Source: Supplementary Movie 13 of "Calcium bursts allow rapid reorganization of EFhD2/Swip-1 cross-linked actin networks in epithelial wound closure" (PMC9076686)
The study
The authors ask what Swip-1 does to the actin cytoskeleton in migrating cells and in wounded epithelium. For wounds, they use a UV laser to destroy one cell in the abdominal epidermis of living Drosophila pupae, a single layer of large polygonal larval epidermal cells, and film its neighbours.

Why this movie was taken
It is the swip-1 mutant counterpart of a wild-type wounding movie. The pupa is 18 h after puparium formation (APF), lacks Swip-1 protein, and expresses Lifeact-eGFP ubiquitously (da-Gal4 driver). Lifeact-eGFP labels filamentous actin, shown in greyscale. There is one panel, filmed by spinning-disk microscopy, labelled "efhd2/swip-1 mutant". Images were taken every 30 s for 60 min, with ablation starting at t = 0. The printed clock reads 00:00 in both the first and last frames, so it may not be usable. Scale bar 25 µm.

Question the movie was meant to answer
In epidermis without Swip-1, how do the cells around a single-cell wound and their actin behave over the hour after ablation, and what happens to the wound area?

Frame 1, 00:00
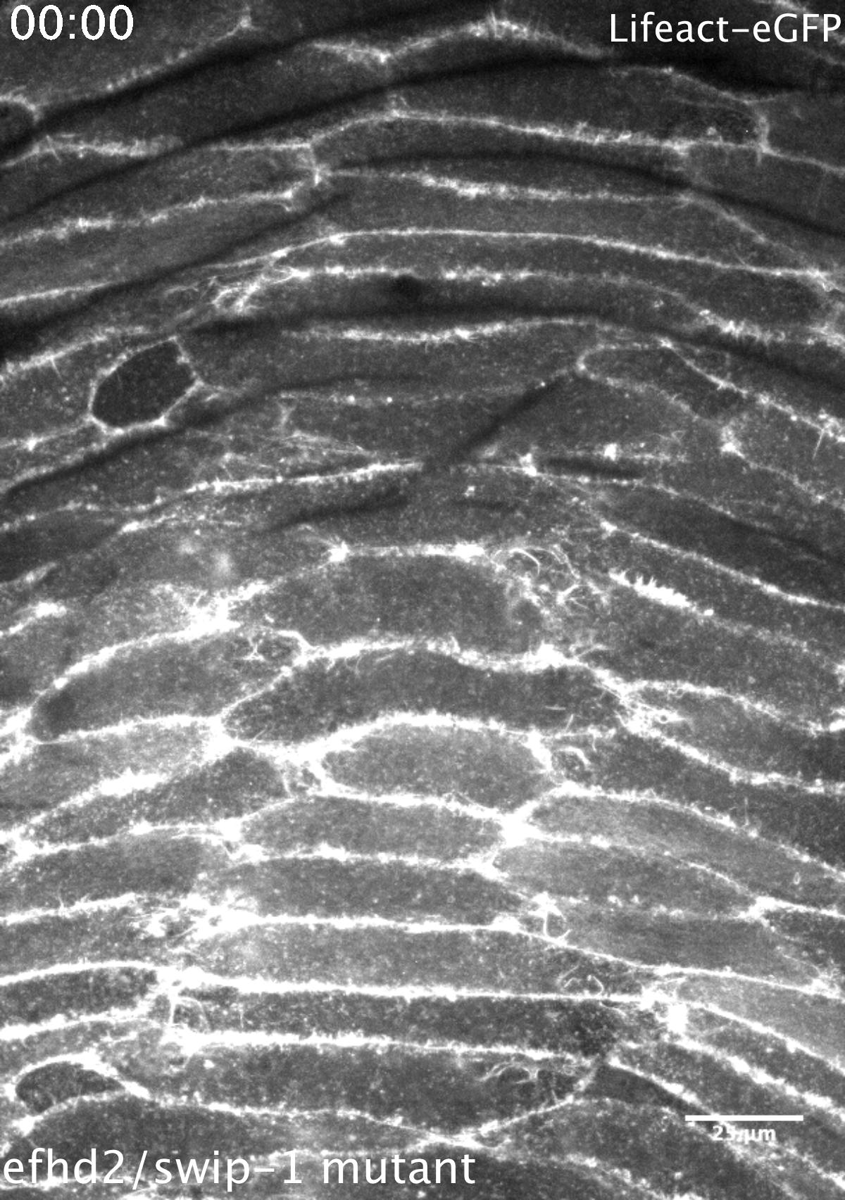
The larval epidermal cells of this pupa form a single-layered barrier of large, flat, polyploid cells joined by adherens junctions. Lifeact-eGFP reports filamentous actin, which is densest along the cell borders, while the cytoplasm carries a finer, punctate meshwork. In other studies of this epidermis, neighbours of a killed cell close the gap with Arp2/3-driven lamellipodia and a contractile actomyosin ring (PMC11519390), after a calcium rise that spreads through the sheet (PMC10070769). Swip-1 crosslinks actin and senses calcium through its EF-hands, so it could link that signal to actin crosslinking in the protrusions. Removing it tests whether the neighbours still build and sustain these structures, and how fast the wound shrinks.

At this moment the sheet appears continuous, with no recognisable ablation gap or wound-edge actin ring. Even without Swip-1, the cells have assembled strong junctional actin and lie in elongated, closely packed rows. Short spikes fringe many borders, and curled filament bundles gather at several cell ends and corners. In the wild-type pupa of the same age, most borders are thinner and smoother, although curled bundles also sit at one corner several rows down; one pupa of each genotype cannot separate mutation from individual variation. One small, actin-poor oval profile away from the centre is rimmed by actin; its identity is uncertain, and it should not be assumed to be the wound.

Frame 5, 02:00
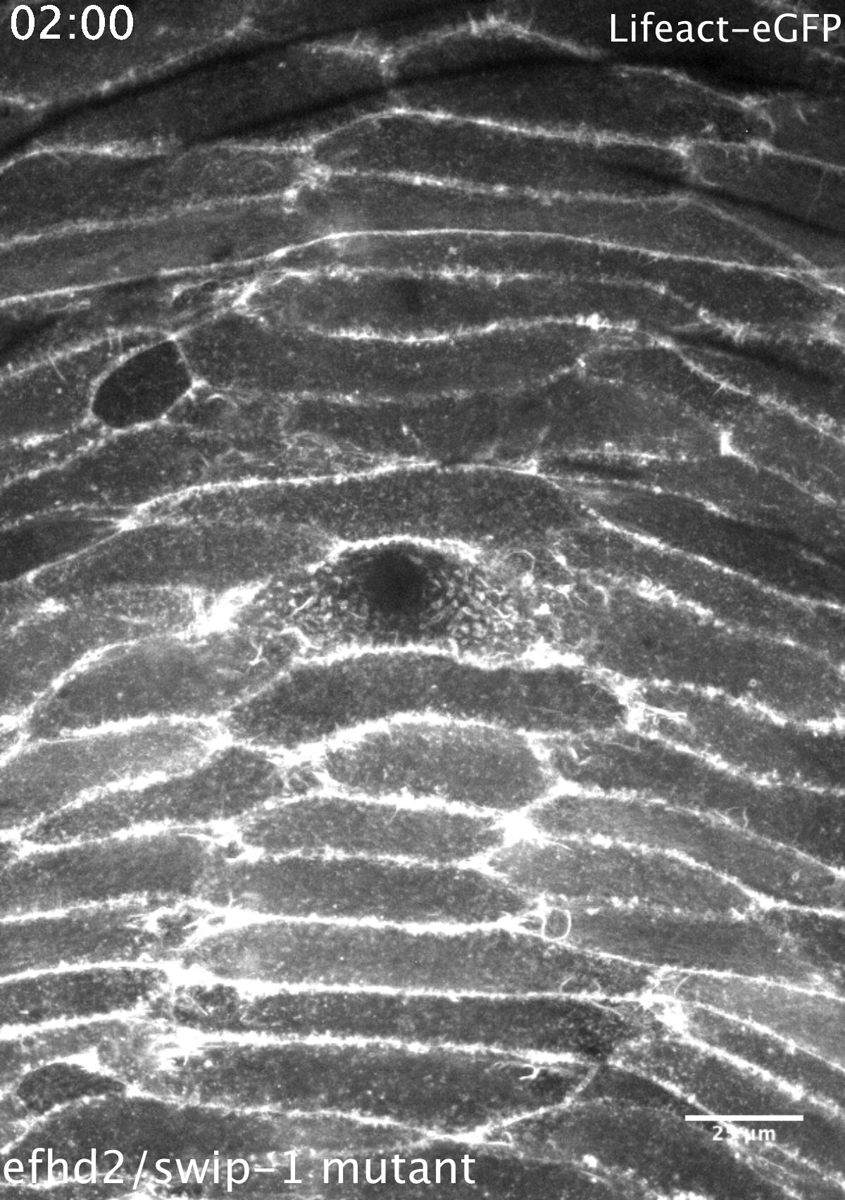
The laser has hit one cell in the middle of the sheet, and its actin cortex is collapsing. By 30 s its fine meshwork has begun to coarsen around a round, actin-poor patch, and by 1 min the filaments are condensing into granules and short, curled bundles. Loss of membrane integrity and a calcium influx would probably drive such a breakdown. The patch may be the exposed nucleus or the damage site.

The neighbours have scarcely moved: the outline of the dying cell is nearly unchanged, with little recoil and no clear lamellipodia across it. Between 1:30 and 2:00, however, Lifeact-eGFP strengthens along its borders, most clearly beside the actin-poor patch, where it forms a continuous, slightly arched band. This could be the neighbours' first wound-edge actin, so early recruitment may not need Swip-1, although a focus shift could contribute.

The actin-rimmed oval profile elsewhere stays unchanged, confirming that it is not this wound.

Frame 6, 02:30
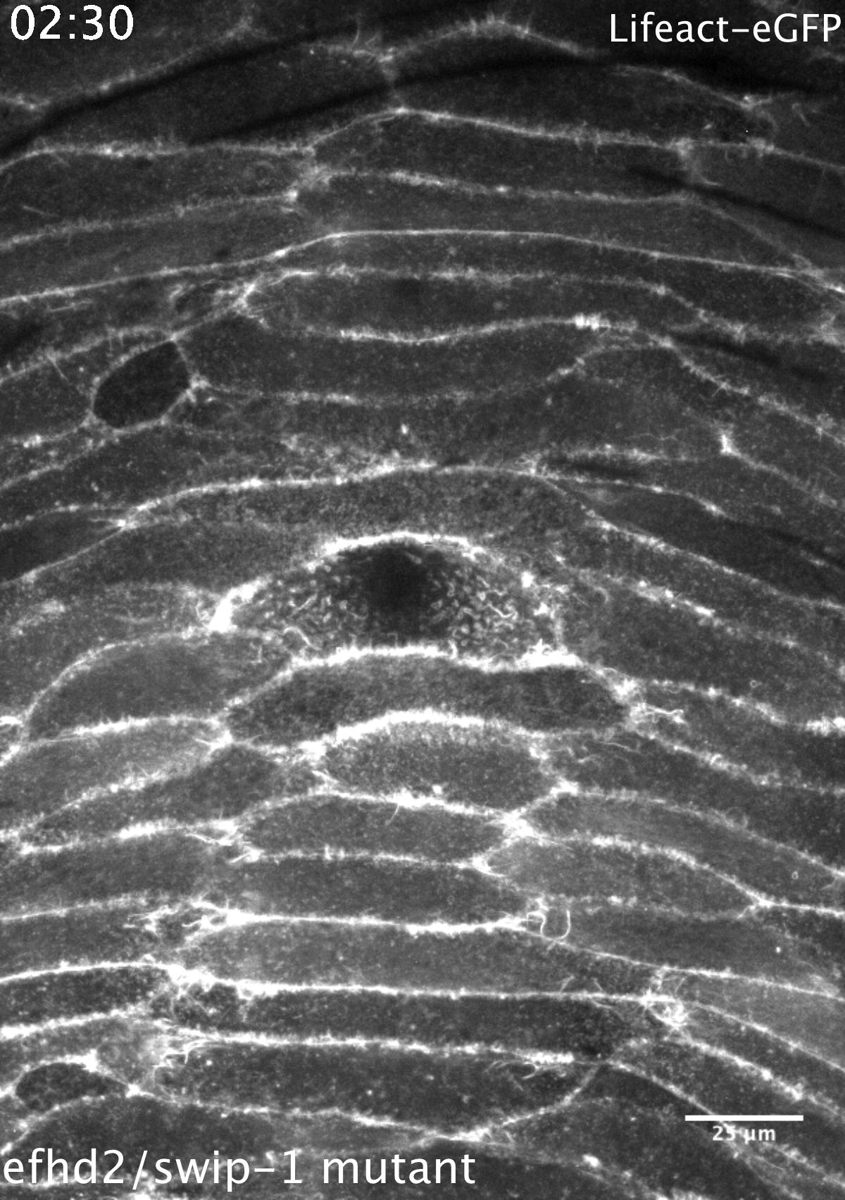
The wound margin is becoming a more complete actin boundary while the dead cell's cortex keeps breaking apart. The arched band beside the actin-poor patch now runs further down toward the left corner, where a loose spray of bundles has condensed into one compact focus. Actin also begins to define the opposite, previously vague end. The neighbours are probably gathering filaments at their wound-facing edges, with tension perhaps starting to align them, but without a myosin marker this cannot be called a contractile cable. Borders elsewhere also look crisper, so a slight focus change may contribute.

Inside, the granules and curls stand out more separately against an emptier background, consistent with loss of the fine meshwork and condensation of what remains.

The gap has not measurably narrowed, and no broad lamellipodium crosses it. Thus, without Swip-1, actin enrichment at the edge precedes visible closure. In the wild-type movie a patchy edge band is likewise present by about 2 min, so this first recruitment shows no obvious delay in the mutant.

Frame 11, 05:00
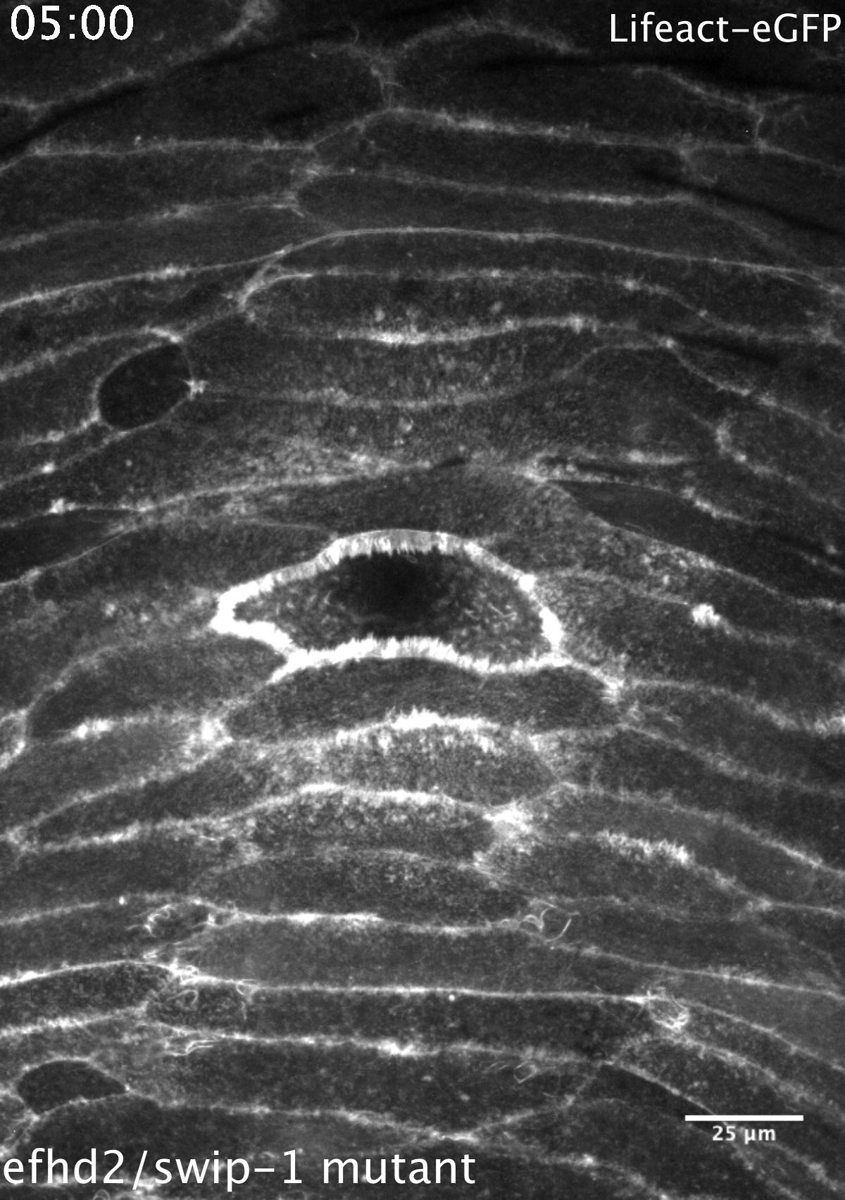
The neighbours have now sealed the margin with a thick, continuous actin belt and begun pushing actin inward. The vague left and right ends join up by about 3:30. From 4:00 the belt becomes a band several micrometres deep, its inner edge comb-like with spikes pointing into the wound. This looks like short lamellipodia ribbed with bundles, probably Arp2/3-driven, rather than a smooth contractile cable alone. Without Swip-1, the cells can therefore still start protrusions; whether they can sustain them is unresolved. The outer outline barely moves, so the open space shrinks mainly because the band fills its rim. The dead cell's granules fade as its cortex continues to disintegrate.

The response also reaches cells without wound contact. Actin spreads from borders into a fuzzy haze two or three rows away, and one cell corner flares around 4:00, then wanes. A calcium wave could drive this, though calcium is not imaged. Many distant borders dim, perhaps through actin redistribution, although focus drift could contribute.

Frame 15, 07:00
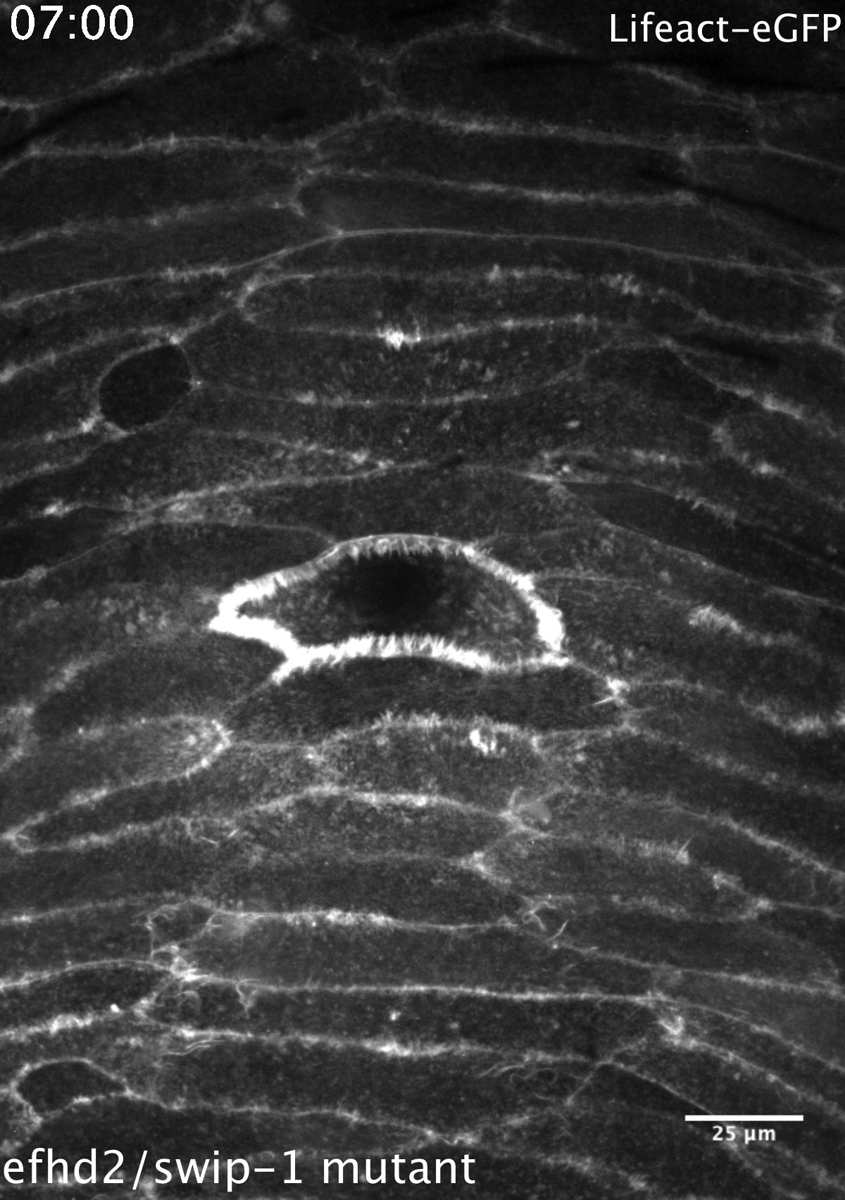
The response is now concentrating at the wound while distant cells calm down. Across the rows beyond the immediate neighbours, the cortical haze and bright border patches of 05:00 fade steadily, as expected if a transient signal such as calcium has passed, although some bleaching could add to this. One cell in the second row instead gathers its diffuse fringe into a compact, looped actin cluster by 06:30, so local remodelling continues.

At the margin, the neighbours keep their dense actin belt, about 5 µm deep, but gain almost no ground: the outer outline and the inner tips stay nearly in place. The belt is reorganising, though. It thickens at the right end, while along the upper arch its spikes become sparser and more separate. The lower edge keeps a dense comb. Probably assembly and disassembly roughly balance, with bundles outlasting the meshwork between them. Wild-type neighbours also gain almost no ground over these two minutes, so the lack of closure is not yet a sign of losing Swip-1.

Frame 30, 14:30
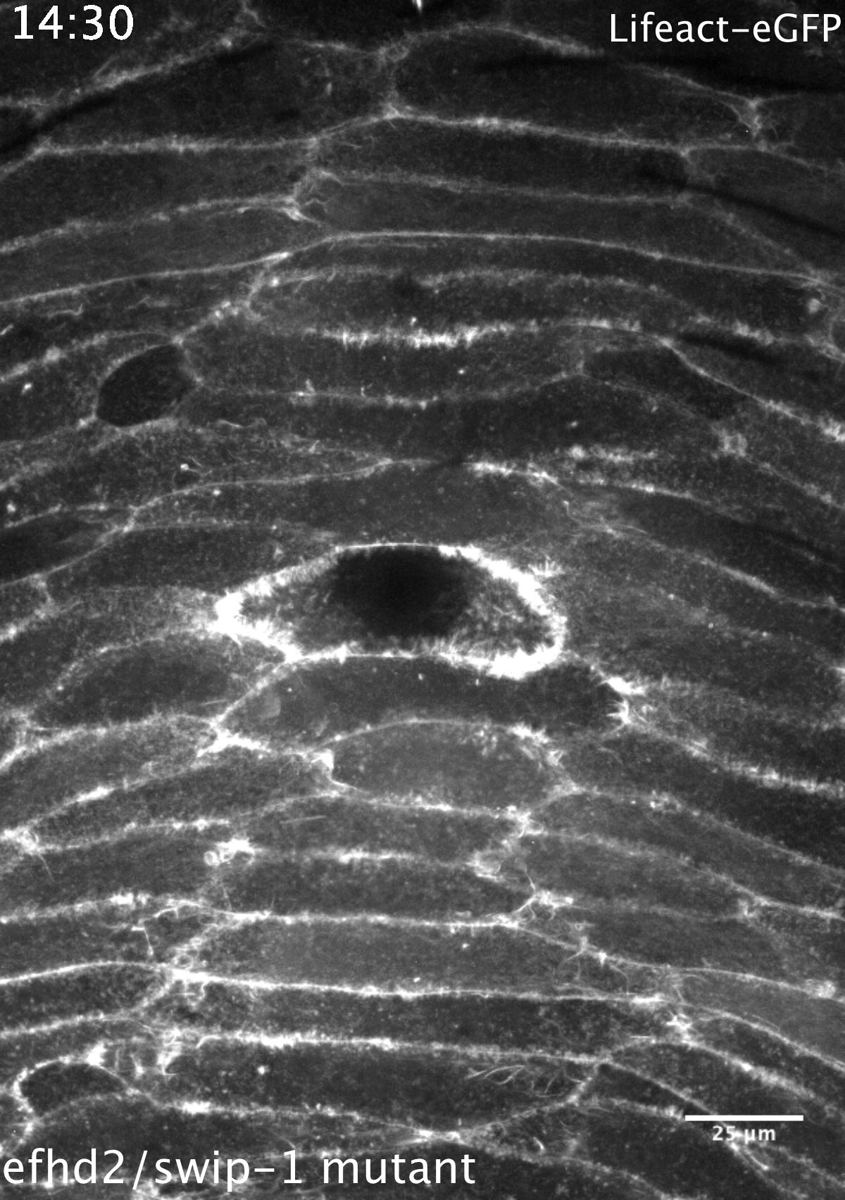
The neighbours are dismantling much of their protrusive actin before the wound has closed. From about 09:30 the dense comb along the lower margin breaks up, and by 11:00 much of that edge is a thin line; the crown and left part of the upper arch thin too. Thick, ragged actin persists at the left corner, right end and upper right. Overall loss now outweighs assembly in the thinning stretches, so the balance suggested at 07:00 has failed there. Because borders elsewhere brighten after 12:00, bleaching or focus cannot easily explain this loss.

The outer outline does not shrink. Wild-type neighbours behave differently by this time: their edge actin has become thicker and their wound outline has lost roughly 30% of its area. A normal switch to a thin contractile cable therefore explains this loss poorly. Without Swip-1, the filaments may be too poorly crosslinked to sustain lamellipodia, although one wound of each genotype cannot prove it.

Farther away, the looped cluster in the second-row cell disperses by about 12:00, while crisp junctional actin returns and corner bundles strengthen. This probably marks recovery from the early response, although a focus or brightness change may exaggerate it.

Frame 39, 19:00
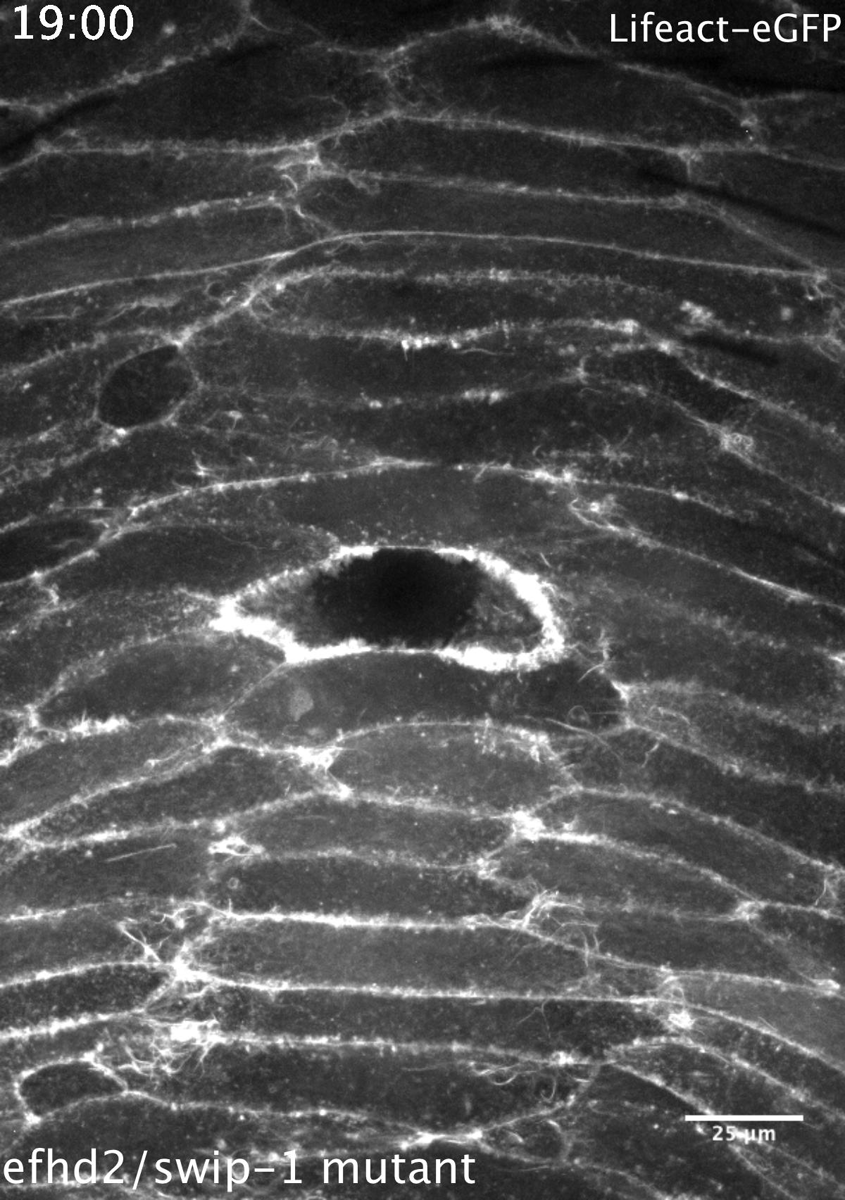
The neighbours are compacting what remains of their edge actin rather than advancing. Allowing for changes in overall brightness, the belt keeps thinning, from about 4.3 to 3.6 µm deep, as its inward spikes shorten. Only the left part of the lower edge becomes a denser, more continuous band; the crown of the upper arch and the centre of the lower edge remain thin lines. The loss seen at 14:30 has therefore not been reversed overall. A shift from protrusion toward contraction is plausible, but the outer outline has shrunk by only about 6% in these four and a half minutes, and actin alone cannot show contraction.

The dead cell's granular remnants retreat as the actin-poor patch widens and gains a ragged edge. This favours a clearing damage zone over an intact nucleus.

Just beyond the wound's lower right, a dense corner patch loosens into thin, curved bundles, while curled bundles build up at corners several rows below. Wild-type cells also curl bundles at such corners, so this remodelling does not by itself mark the loss of Swip-1.

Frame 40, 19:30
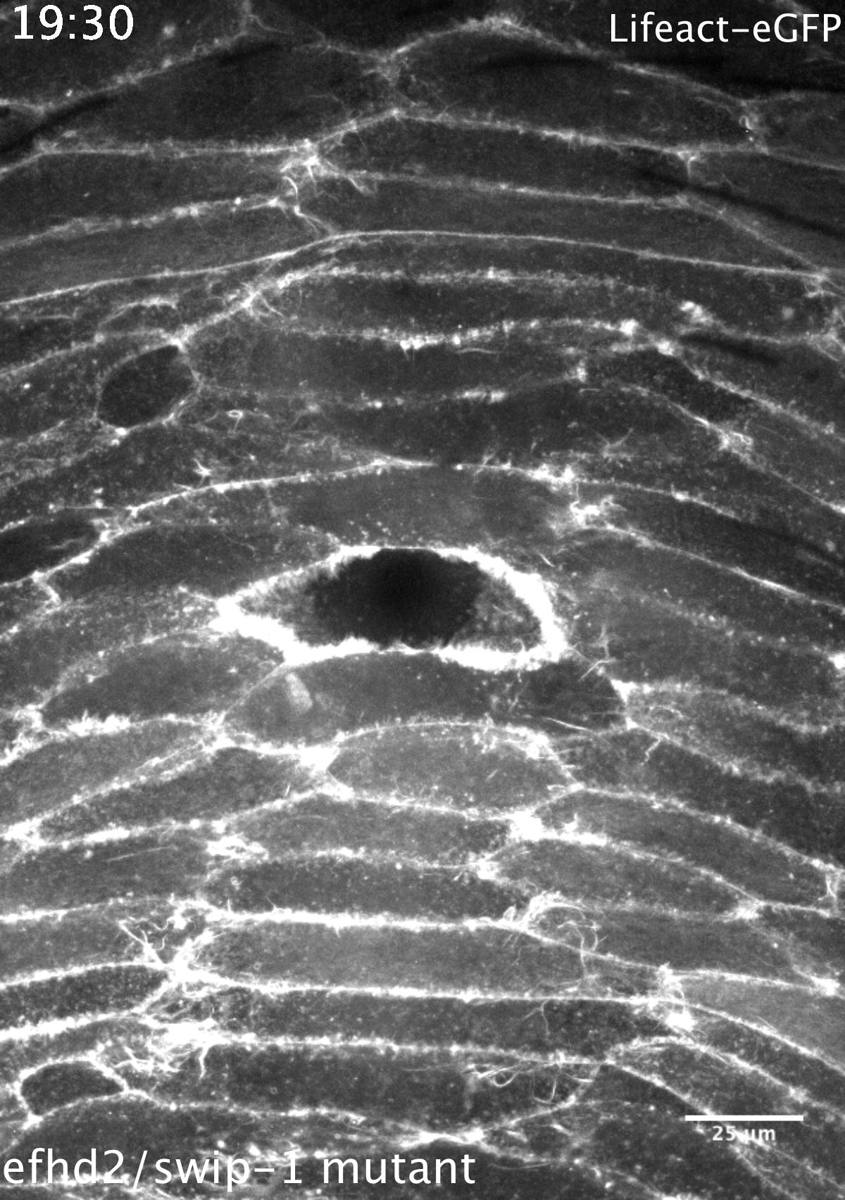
The wound-edge cells hold their actin belt almost unchanged over these 30 s. The outer outline, the actin-poor damage zone and the gaps between inward spikes all stay in place, so the compacted belt persists without yet producing measurable closure. This is too short an interval to tell tension from stalling.

Several rows below the wound, Lifeact-eGFP rises at once along borders, in corner bundles and in the cytoplasm. New assembly would be expected to favour particular sites, so a focus or brightness shift is the likelier cause, and the stronger bundles should not be read as a second actin response. Their arrangement is largely the same, with only small rearrangements of the curled filaments at cell corners.

Beneath or within the neighbour just below the wound, a diffuse, rounded body elongates and shifts slightly toward the margin. Its speed and shape change would fit a hemocyte crawling under the epidermis, since the driver is ubiquitous, but it has no identifying marker.

